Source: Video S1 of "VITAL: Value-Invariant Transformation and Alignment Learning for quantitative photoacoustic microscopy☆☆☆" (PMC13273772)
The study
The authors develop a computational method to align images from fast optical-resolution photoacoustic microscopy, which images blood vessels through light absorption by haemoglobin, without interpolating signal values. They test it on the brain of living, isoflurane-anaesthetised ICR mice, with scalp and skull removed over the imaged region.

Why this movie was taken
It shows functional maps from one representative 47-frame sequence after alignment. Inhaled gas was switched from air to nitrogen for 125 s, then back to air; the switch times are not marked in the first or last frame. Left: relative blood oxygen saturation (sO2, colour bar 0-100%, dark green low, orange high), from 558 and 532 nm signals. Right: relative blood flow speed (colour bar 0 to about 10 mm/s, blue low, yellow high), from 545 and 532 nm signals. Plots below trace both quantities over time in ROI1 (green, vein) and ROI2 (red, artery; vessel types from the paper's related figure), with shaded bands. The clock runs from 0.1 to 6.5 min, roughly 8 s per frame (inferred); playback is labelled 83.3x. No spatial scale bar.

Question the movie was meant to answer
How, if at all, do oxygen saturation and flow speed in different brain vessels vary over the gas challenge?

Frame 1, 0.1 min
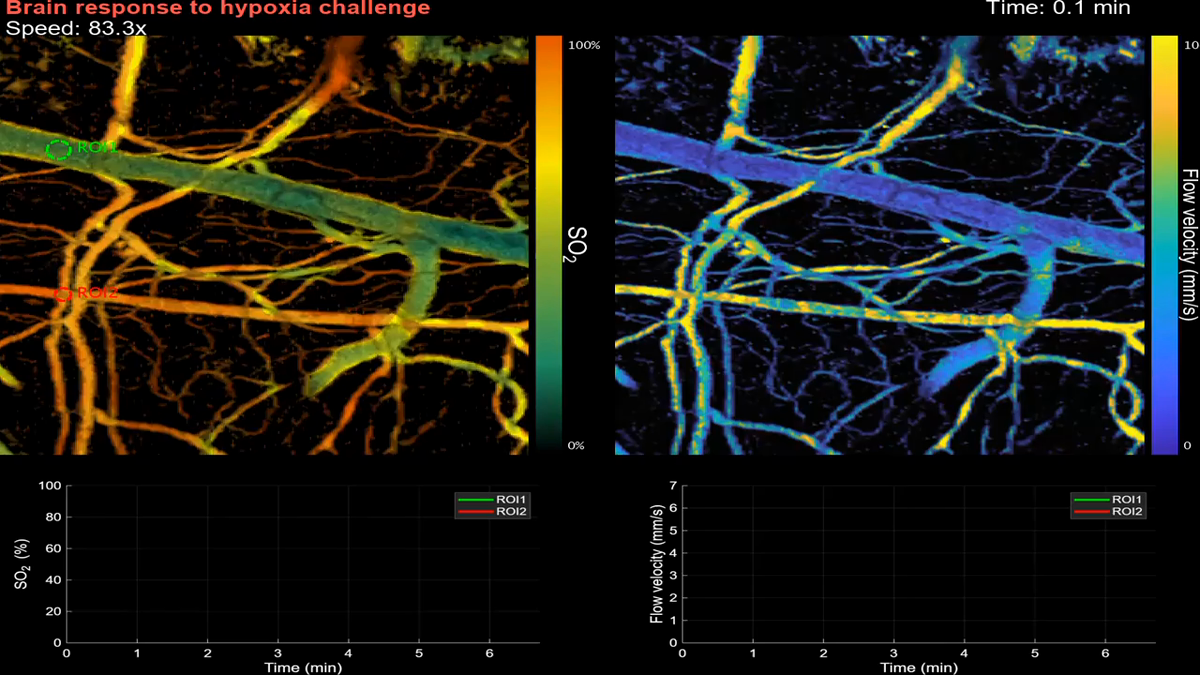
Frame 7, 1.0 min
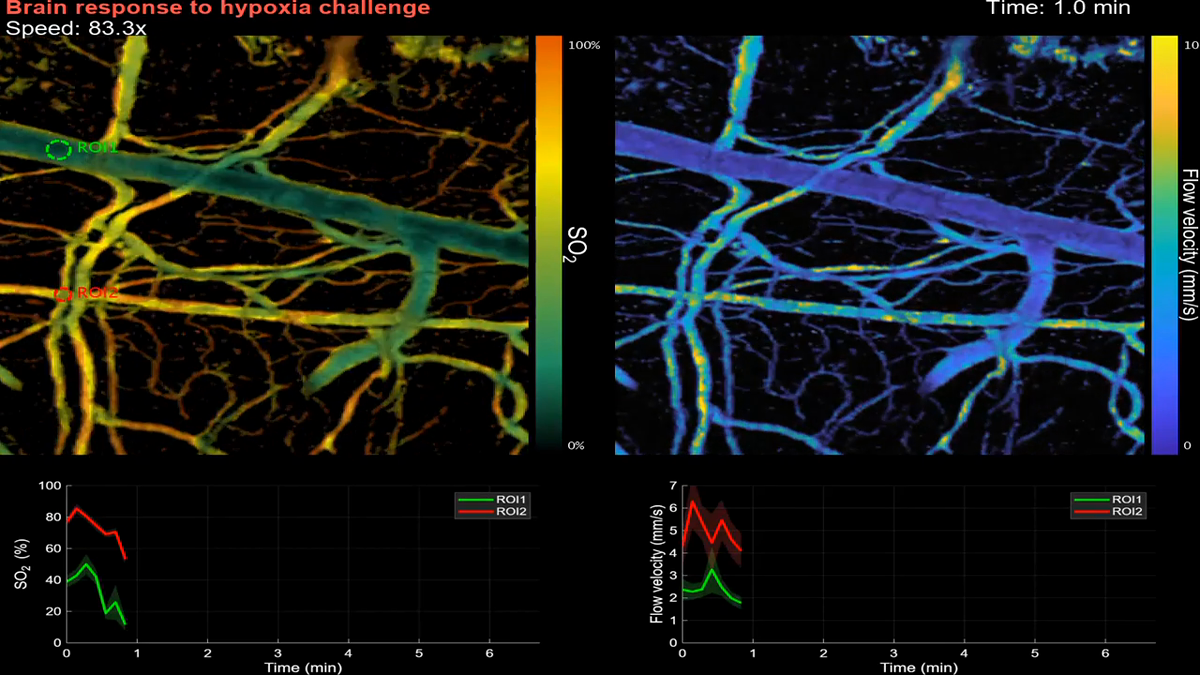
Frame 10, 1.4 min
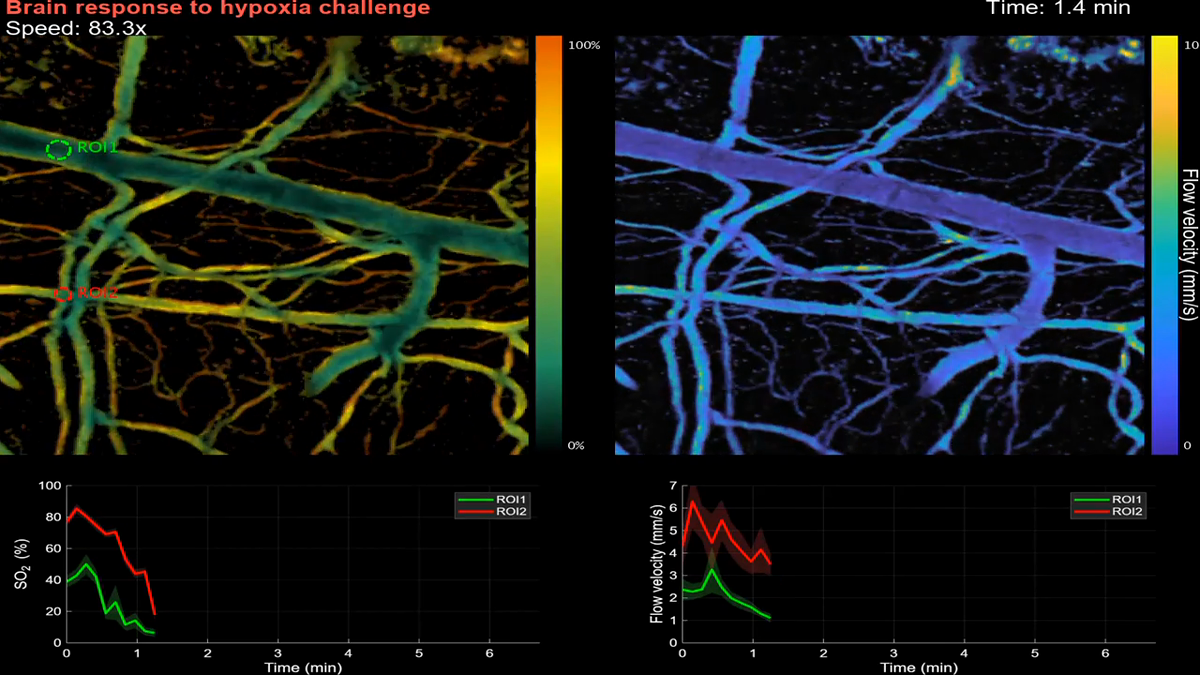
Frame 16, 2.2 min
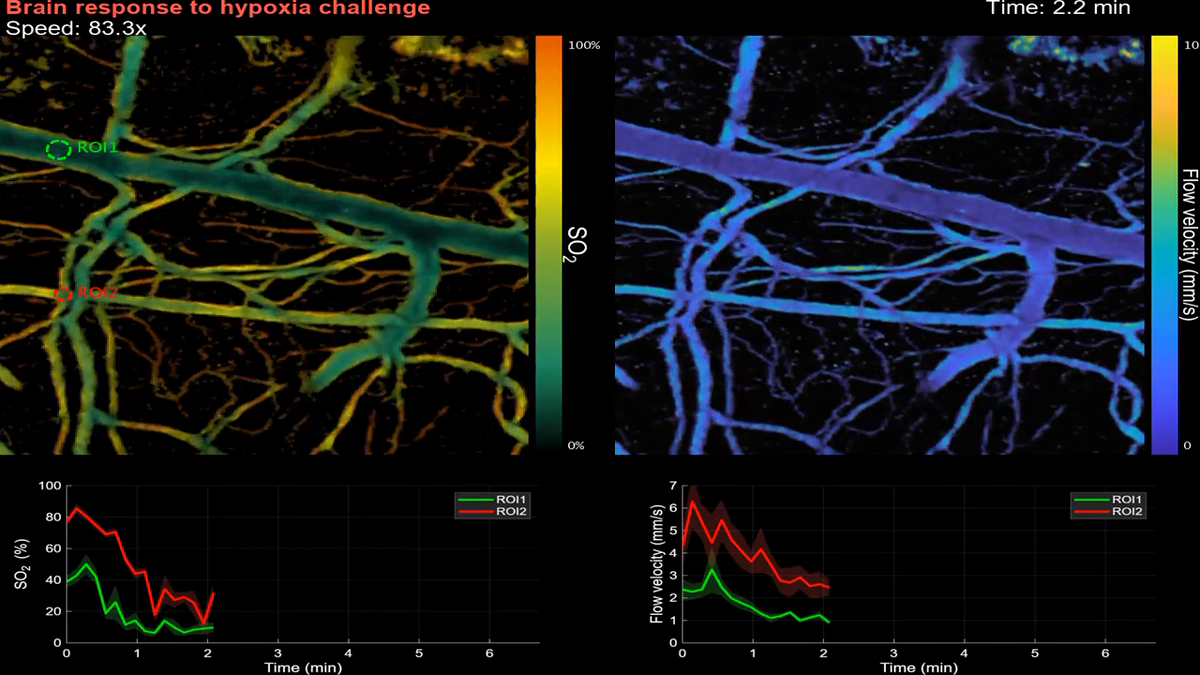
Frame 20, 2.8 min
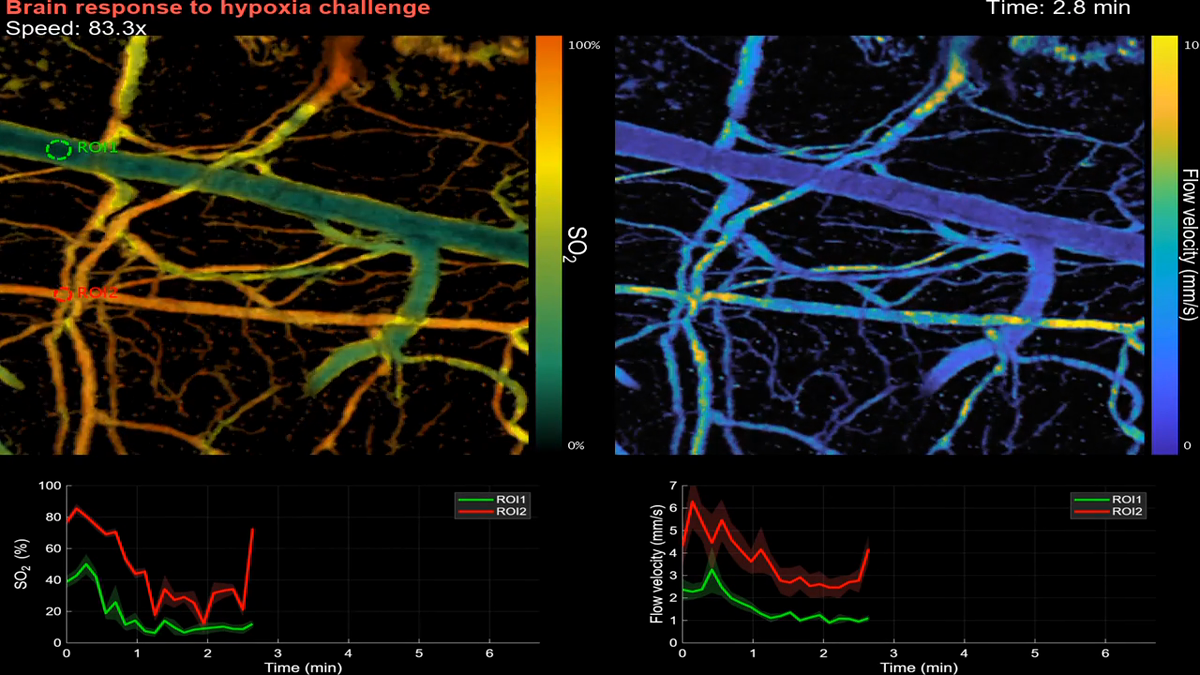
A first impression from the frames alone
SO2 dips form a column-like band that seems to drift across the field and return every 4-5 frames. Seen: dips affect arteries and veins in the same vertical strip. The left side dims around frames 10, 15, 19, 24, 29, 36, 41 and 45. The middle dims at 27 and 43, and the right at 31-35 and 44. The sequence is irregular and not every frame is displayed. Inference: if the slow scan axis runs left to right, a disturbance with a period slightly longer than the roughly 8 s frame (about 10 s) would be sampled as a drifting band. Other aliases are possible. Artery and vein dimming together argues against oxygen transport, so pulse-energy drift at 558 nm, or slow motion or focus change, is more likely. A roughly 0.1 Hz vascular rhythm is less likely but worth excluding. The band would contaminate single-sample ROI readings.

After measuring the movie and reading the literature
Scan-time stripes masquerade as blood-oxygen swings
Blood-oxygen readings in this one movie rise and fall in vertical, scan-aligned stripes that cross arteries and veins together, so most of the recovery-phase wobble in the two plotted oxygen curves is probably a measurement artefact, while the much larger drop under nitrogen stands.

The movie asks how oxygen saturation and flow respond to nitrogen breathing. The first reader saw saturation dip in vertical bands that seemed to drift and return. A regular return was tested and not established; the cause cannot be tested from this movie; and the bands are clear mainly during recovery. Everything below concerns one movie of one animal.

The bands themselves are real. I converted display colours back to saturation. Artery and vein column profiles rise and fall together in 25 of 25 recovery frames (median r=0.82), against -0.15 to 0.11 for mismatched frames. In 19 of 19 selected dips where both were measurable, both fell. During hypoxia the coupling exceeds 0.5 in only 4 of 10 frames, perhaps because venous values sit near the floor. Vessels at top and bottom agree (r=0.60), left and right on the same row do not (-0.17). Columns hold 53% of residual variance, rows 11%.

The geometry matches the scan. Fast lines run vertically and step across the field. I infer an 8.33 s frame with about 5 s visible, making a dip roughly 1 s long. In true time there is a weak 10.1 s peak, near the reader's guess, but it fails testing over frequencies (p=0.27; 0.30) and fades in the second half. Injected rhythms were found in 15 of 15 trials at 0.8 sd or more but 5 of 10 below that, so a weak rhythm remains possible.

A 1-s fall in arteries and veins together is implausible as oxygen transport. Flow from 545 and 532 nm does not follow the bands overall (r=0.04) and is ordinary in 19 of 22 dips. Against this, the deepest dip came with an 11.6% flow fall, and flow reads exactly unchanged in 10 dips, so this test is limited. The unshared channel is 558 nm, made by Raman conversion in a long multimode fibre, with no energy correction found. Unstable 558-nm output is my leading inference, about 60%; brief motion or focus change remains open.

The consequence concerns the two plotted traces. In recovery the artery trace follows separate vessels in its own columns (r=0.89) and the vein trace follows non-vein vessels (r=0.83); distant strips do not follow them. Their individual swings, and at least part of their co-fluctuation (r=0.62), should not be read biologically. The nitrogen response is much larger and stands.

Fig. 8d plots the traces without comment on bands; Figs. 5 and 9 do not show them. PMC7289453 already measures and corrects this kind of energy error. An ordinary artefact, worth flagging.

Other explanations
1. Motion or focus change (breathing, gasps, scanner settling), about 20%, counted within the 85%. For: columns are time; chromatic focus or odd-even mis-pairing could alter the ratio; frame 36 also lost flow signal. Against: flow unaffected in 19 of 22 dips; shared probe fibre. Vessel displacement could not be tested: frames are registered and display brightness is nearly a fixed template.

2. Registration (VITAL) error, under 10%. For: nearest-neighbour warps duplicate or omit pixels. Against: one deformation is used for all bands and vessels of different course share the column. Unregistered data are not available.

3. Real vascular rhythm near 0.1 Hz, about 3%. For: 0.099 Hz peak, local p=0.002, and a flow fall in one dip. Against: global p 0.27-0.30, weak in the second half; no artery-vein lag; a 1-s desaturation in arteries and veins together is physiologically implausible (established knowledge).

4. Colour decoding or compression, under 3%. Stripes are visible by eye and appear in the authors' own ROI traces.

5. Gain common to all wavelengths, under 5%: cancels in the ratio.

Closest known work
Nearest: PMC7289453 (passages opened). Dual-wavelength 532/558 PAM of mouse brain; measured 1.64% 558-nm energy deviation and compensated it in the sO2 equation. Same: the suspected error source, already handled as routine. Differs: crystal Raman source, compensated, no stripes described in the passages read.

PMC12157818 (review, passages opened): SRS output varies with temperature, airflow and time; photodiode correction advised; describes a closely similar three-path source. No stripe pattern in passages read.

PMC12980567 (passages opened): SRS sO2 PAM with per-wavelength energy compensation; names breathing, motion and pulse energy as sO2 error causes.

PMC9110749 (passages opened): fast 532/558 PAM of hypoxia in mouse brain; warns of thermal sO2 bias, not bands.

PMC9519743, PMC10881994: listings only; geometric correction.

Left as new: nothing biological. Only the demonstration that this movie's two plotted recovery traces carry a column-shared error.

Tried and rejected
- First colour inversion dropped dark vein interiors; looser limits used. First variance split returned NaN; fixed.
- First trace digitisation included the legend and had the wrong time axis, giving r near 0; redone with calibrated axes and values matching the plot, then repeated with separate vessels only.
- Periodicity in both scan directions with frame-shuffle nulls: not significant; injected rhythms as positive control.
- Brightness as raw-amplitude proxy: nearly fixed, uninformative. Vein sO2-brightness r=-0.45 probably reflects the dark, ambiguous end of the colour bar.
- Masks come from recovery sO2; clipping near 100% may compress arterial swings.
- Hypoxia phase: coupling only 4 of 10 frames above 0.5, so the band claim rests mainly on recovery.

